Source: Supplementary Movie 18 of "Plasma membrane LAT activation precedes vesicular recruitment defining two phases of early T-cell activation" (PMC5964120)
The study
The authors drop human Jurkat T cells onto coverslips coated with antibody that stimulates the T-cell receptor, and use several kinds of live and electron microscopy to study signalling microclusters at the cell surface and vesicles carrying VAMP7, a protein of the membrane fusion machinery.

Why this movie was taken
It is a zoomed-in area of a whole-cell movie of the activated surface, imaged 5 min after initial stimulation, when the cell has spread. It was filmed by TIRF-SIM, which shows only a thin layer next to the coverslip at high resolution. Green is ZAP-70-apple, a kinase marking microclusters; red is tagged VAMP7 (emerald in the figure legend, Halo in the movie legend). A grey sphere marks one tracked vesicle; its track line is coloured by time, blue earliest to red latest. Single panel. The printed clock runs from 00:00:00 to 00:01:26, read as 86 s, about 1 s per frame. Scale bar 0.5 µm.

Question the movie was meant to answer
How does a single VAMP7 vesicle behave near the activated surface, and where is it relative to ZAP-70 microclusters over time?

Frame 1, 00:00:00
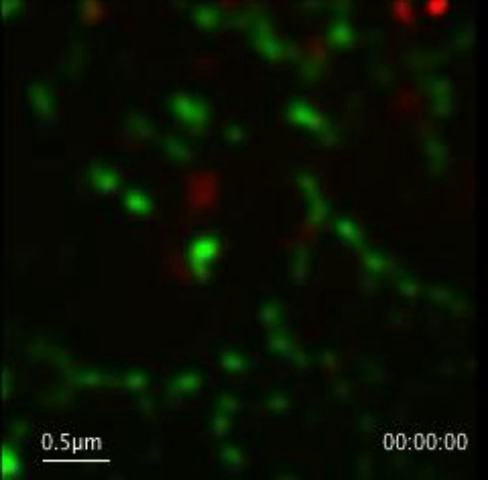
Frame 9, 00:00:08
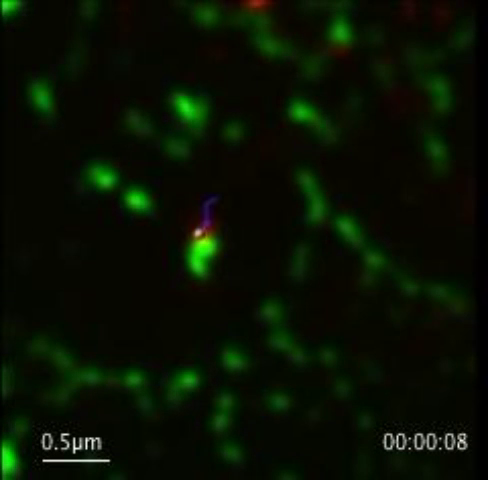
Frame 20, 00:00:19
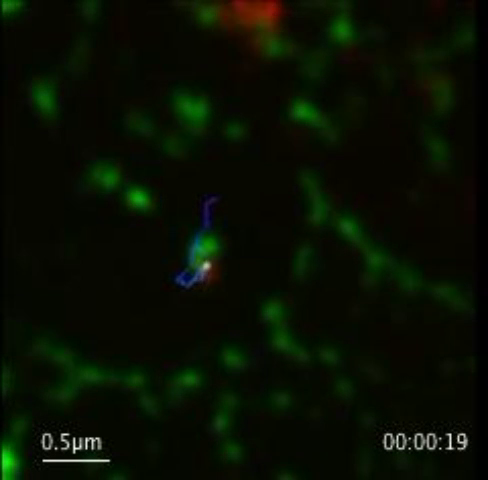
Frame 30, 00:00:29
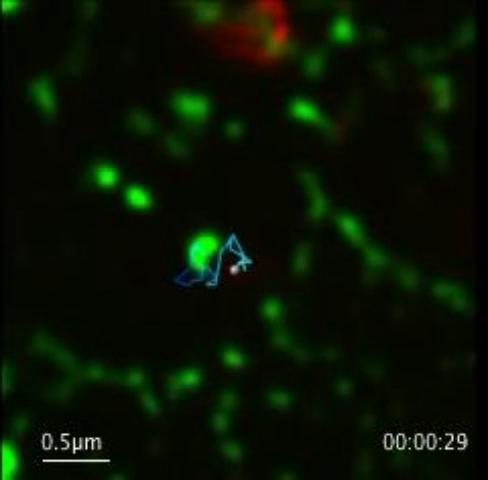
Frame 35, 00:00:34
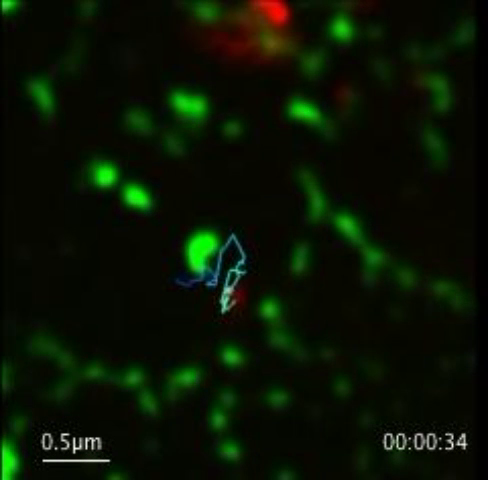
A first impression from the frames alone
The track may join two VAMP7 compartments: one arrives, brightens on ZAP-70 and vanishes, while another was already at the far flank. Seen: at 0-2 s a second, fainter VAMP7 patch lies on the far flank of the bright microcluster while the vesicle to be tracked is still in the gap. The tracked vesicle arrives, becomes compact and overlaps ZAP-70 at about 8-9 s, and is nearly invisible by 12 s. At 14 s bright VAMP7 appears beyond the cluster, roughly 0.1 µm from where the flank patch was. Inference: the 12-14 s step could be the resident compartment rising back into the TIRF layer, with the track switching to it. The first vesicle's arrive-brighten-vanish sequence would then allow fusion or departure at a signalling site, and later recoveries of VAMP7 would not exclude it. One vesicle changing depth remains equally possible.

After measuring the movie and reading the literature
Tracked vesicle probably dims, not swapped
In one event in one cell, a faint second VAMP7 patch lies beside the signalling cluster at the start but fades before the tracked vesicle arrives, and the vesicle then dims for two frames as it leaves, so one vesicle is the likelier reading although a swap between two cannot be excluded.

The limits first. This is one event in one cell, with no independent repeat in four other movies opened. Raw frames, depth information and a pH-sensitive tag would settle it and are not available. The parent recording was tried as a test of continuity and did not resolve the dip.

The question is whether one printed track joins two VAMP7 compartments as it crosses a ZAP-70 microcluster.

Much of the observation is real. In frame 1 a faint VAMP7 patch lies on the far flank while the vesicle to be tracked is in the gap: red excess 16.6 against controls near 1.3. The bright spot at frame 15 appears 0.08-0.13 µm from it.

Two things weaken the swap. The patch fades to 1.8-2.6 by frames 7-10; even a quarter of it, added back, would read 6-7. Leaving sideways and sinking look alike here. And the arriving vesicle does not vanish as described: VAMP7 is bright at frames 11-12, shifts to the cluster's left edge, then dims to 36% and 22% at frames 13-14 while its centroid moves down that edge, and recovers at 15. The moves, about 0.11 µm, are ordinary for this track. Other ZAP-70 clusters stay steady, so whole-field defocus is unlikely. The same track dips in two other episodes.

Several measurements go the other way. At frame 14 the signal is a flat plateau, more like the early patch than a dimmed copy of the frame-15 spot. Frame 13 is wider than a dimmed-spot control, 130 against 110 nm. In the parent movie neither the carrier at 13-14 nor the early patch rises clearly above chance. Similar brightness before and after is weak evidence, because brightness varies widely.

The parent, Movie 16, does add history. Before Movie 18 begins, a bright body travels from the gap to the left flank, then drops out in one frame as the gap signal rises. The flank patch is probably its remnant (inference), so it was mobile, not resident.

I keep one carrier with a brief dip at about 65%, lowered after these tests; a swap is about 20%. A depth change as the cause is untested, and fusion is not supported.

The source paper shows one vesicle and no panel for 0-15 s (Fig. 5c). Its Fig. 6 shows VAMP7 vesicles merging in lattice data. VAMP7 fusion was scored elsewhere at 10 Hz with a pH-sensitive tag. What is new is only the frame-level account of this event.

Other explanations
1. Track switch: the flank compartment sinks at frames 1-8 and returns at 14-15 as the arriving vesicle leaves. For: within 0.08-0.13 µm of the patch; frame-14 profile resembles the patch; parent does not bridge the dip. Against: patch near background at frames 7-10; VAMP7 already moves down the edge at frames 12-13. About 20%.
2. Fusion of the first vesicle at the cluster, a special case of 1. For: brightens on arrival, then falls; frame 13 slightly wide (130 against 110 nm). Against: flux falls at frame 11 and recovers at 12; no clear spread at 14; 1 s sampling and a tag not shown to be pH-sensitive cannot score it. About 4%.
3. Merging with the dim flank compartment. For: both nearby; the paper shows VAMP7 vesicles merging in lattice data (Fig. 6b). Against: no flux gain after the dip. About 6%.
4. Focus or codec effects make the dip. Other clusters are steady and the parent shows the dip too, but codec shaping of dim frames is likely. About 5%.

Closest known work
Nearest: PMC5964120 (source, opened): the same vesicle and track, shown as one vesicle; VAMP7 vesicle merging and splitting and transient appearance at the synapse are reported separately. Left as new: only the frame-level description of the flank patch and two-frame dip in this one event.
PMC6692471 (opened at passages): VAMP7 granule fusion in cytotoxic T cells in TIRF, scored as a pHuji rise or mCherry drop within 300 ms at 10 Hz. Same protein and geometry; different cell type, faster sampling, pH-sensitive tag.
PMC7916135 (opened at passages): live TIRF of LAT and VAMP7 in Jurkat cells every 5 s; vesicles appear and move in the evanescent field; no such event reported in the passages read.
PMC5760724 (HybTrack; search abstract only, not opened): difficulty of tracking dim particles.

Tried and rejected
Registration to Movie 16 first failed because the scale range was wrong; widening it gave 0.204, correlation 0.876, and merging repeated video frames into 45 raw frames gave one clear time offset, 25 (mean correlation 0.465). The fit is weak at the dip itself: 0.12 and -0.03 at frames 13-14.
The parent as an independent test of continuity failed: neither the dim carrier nor the early patch stands clearly above null. The earlier parent box values (10.6 falling to 2.4-3.1) are likewise too noisy for timing.
Injecting a spot into frame 8 was uninformative because the approaching vesicle dominated; frame 22 was used. Wide-window radii of 180 and 165 nm at frames 13-14 exceed or match the dimmed-spot control (146 at 25%, 163 at 15%); tight windows reduce but do not remove the frame-13 excess.
The movies disagree on scale: Movie 16's bar implies about 5.8 nm per Movie 18 pixel, and its clock about 1.6 s per raw frame (inferred), so distances may be about 23% smaller and intervals longer.

